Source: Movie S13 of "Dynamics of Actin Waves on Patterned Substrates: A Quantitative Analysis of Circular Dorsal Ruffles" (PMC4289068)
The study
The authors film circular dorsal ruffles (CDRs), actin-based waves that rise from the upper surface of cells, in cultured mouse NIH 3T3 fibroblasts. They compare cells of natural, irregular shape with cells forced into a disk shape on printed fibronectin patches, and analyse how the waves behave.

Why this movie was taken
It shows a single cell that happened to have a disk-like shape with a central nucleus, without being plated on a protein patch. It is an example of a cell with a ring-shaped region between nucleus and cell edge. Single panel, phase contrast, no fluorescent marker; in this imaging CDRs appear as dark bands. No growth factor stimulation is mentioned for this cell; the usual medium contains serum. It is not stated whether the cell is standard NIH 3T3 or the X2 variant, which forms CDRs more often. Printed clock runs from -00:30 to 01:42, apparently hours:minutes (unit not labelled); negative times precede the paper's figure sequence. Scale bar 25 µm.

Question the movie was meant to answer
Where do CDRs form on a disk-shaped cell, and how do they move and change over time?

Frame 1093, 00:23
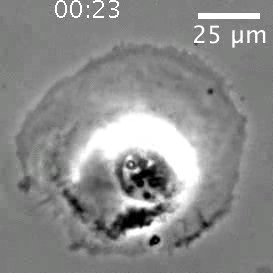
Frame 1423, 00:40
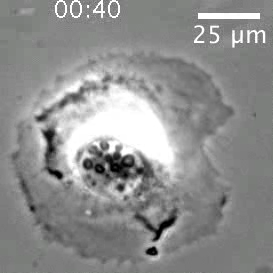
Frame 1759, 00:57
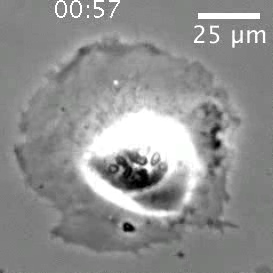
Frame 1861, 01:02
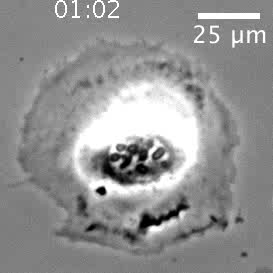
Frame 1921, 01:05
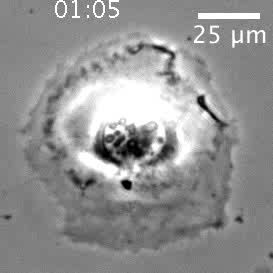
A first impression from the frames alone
Two sectors keep nearly the same firing schedule after rotation has ended. Frames: ruffles occupy the lower lamella at about 00:07, 00:22, 00:34, 00:48, 01:02, 01:14, 01:26 and 01:39. They occupy the left flank at about 00:12, 00:26, 00:40, 00:53, 01:07, 01:19, 01:31 and 01:42. Intervals are roughly 11-15 min in both, and the left lags the lower sector by about 3-6 min throughout. The sequence continues although the single clockwise wave closes at 01:09 and the later arcs arise separately on opposite sides of the nucleus. The right and upper sectors look less regular after 01:04. Inference: a local recovery time or slow oscillator may set the period, so that rotation was one phase pattern laid over it. If track length divided by front speed alone set the period, losing the rotating front should have broken the schedule. The notes describe the later arcs as fresh nucleation and do not report this continuity. Times were read by eye from sparse frames and there are few cycles.

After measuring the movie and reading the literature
Two cell regions ruffle on schedule after rotation
In one disk-shaped fibroblast, two regions of the cell surface kept ruffling about every 13 minutes for several cycles after the wave circling the nucleus died out, although later ruffles reached them by different routes.

Two tests that would settle this could not be run: many disk cells losing an orbit, and a marker of recovery. One result came out against the claim: the last lower ruffle begins at about 98-99 min but is still rising at the film's end, so its peak comes at least 2 min late.

Circular dorsal ruffles in this disk-shaped fibroblast first circle the nucleus for nearly two laps, which is what the paper shows. The reader noticed that the lower lamella and left flank seem to keep time after rotation stops.

The timing is largely real. The lower sector fires 7 times, and 6 of 6 complete intervals are 12-14 min under centroid timing. The left flank follows by 2-6 min at about 13 min per cycle, less robustly to the choice of ring. Only two intervals per sector end after 69 min, and the claimed left firing at 01:42 is not supported.

The story around it needs correcting. The orbiting front died at about 35 min on the right, as a new arc lit up under the nucleus. Three clockwise fronts followed. So 01:09 is the end of a later front, and clockwise conduction never wholly ceased.

This improves the test. Five lower firings follow the lost orbit: an arc, two clockwise fronts, an isolated patch and a slower front. The patch and arc kept step without a front from the right. By centroid, passage from right to bottom lengthened from about 3.6 to 6.1 min (4.7 by trailing edge), yet the interval did not lengthen. Track length divided by speed does not set it alone. Local recovery is the simplest reading, but the cause is untested, and 5 of 7 firings did arrive with clockwise fronts.

It is not a cell-wide clock. In the upper and right sectors the eight orbit intervals were 13-16 min, but 21 of 26 later ones were 11.1 min or less. Before the orbit the left sector was irregular. Chance is a live rival: the probability of such steadiness somewhere among twelve sectors is 0.12 or about 0.01, depending on whether these sectors are in the pool.

Elsewhere, a spot refires every 5.2 min and a printed disk cell every 4.5-6.1 min per sector, so no single period holds across cells.

The nearest paper is the source itself, which reports local refiring and suggests that its period reflects recovery. What remains new is following fixed places in one cell through the loss of an orbit: a new case of a known kind.

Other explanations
(a) Conduction: successive clockwise fronts pace the sectors; about 30%. For: 5 of 7 lower firings arrived with clockwise fronts, so rotation persisted in broken form. Against: the arc at 37 min and patch at 75 min kept step without one, and slower fronts did not lengthen the interval.
(b) Chance or selection of the steadiest sectors; about 12%. For: p 0.12 for any of 12 with all intervals pooled; neighbours are not independent; last interval runs late. Against: p 0.005-0.016 when the pool excludes these sectors, and 210 deg agrees under all scores (CV 0.04-0.06).
(c) Cell-wide oscillator; about 5%. Against: active area shows no 13-min rhythm (best fit 19 min, weak) and the 0-90 deg sectors run at other intervals.
(d) Artefact of halo, nucleus, debris or repeated frames; about 3%. No repeated frames; the stuck particle is a thin line filtered out; ruffles are plain by eye. Edge and nucleus do blur the left sector in fixed circles.

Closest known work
PMC4289068 (source, opened) is nearest: same local periodicity and recovery-time hypothesis. Left as new: following the same places in one cell through the loss of an orbit, with opposite outcomes on the two sides.
PMC5902610 (opened): CDRs recurring at the same location about every 20 min in RAB35-expressing cells; no orbit or before/after comparison.
PMC5481797 (opened): bistable front model of CDRs; leaves out single spirals and periodic patterns under confinement.
PMC13281794 (opened): mitotic mast-cell waves whose period scales with cell size and depends on PI(3,4)P2 turnover; different cell and wave, but it shows that a biochemically set period may vary with cell size, so the reader's circumference test is not decisive.

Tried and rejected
Active area as a global oscillator: no 13-min rhythm. Autocorrelation after 69 min alone: too few cycles, so 35-102 min was used; 12.6-12.9 min at 180-210 deg (r 0.76-0.83), 12.6-13.3 at 270-300 deg (r 0.46-0.73), but no peak at 240 deg (r -0.09). Neighbour-lag front speed after 35 min: unreliable with mixed directions; transit times used instead. A period independent of circumference: S14, ring about 119 um, about 5.5 min, against about 13 min on the about 190 um circle of Fig. 5B, so one period common to cells is rejected. S14 carries several waves at once, and its period is far below a lap at the published 0.10 um/s (about 20 min). My earlier statement that silences at 0-90 deg in the orbit were 11-13 min was too narrow; they are 6.2-13.1 min, against 1.7-9.6 min later.

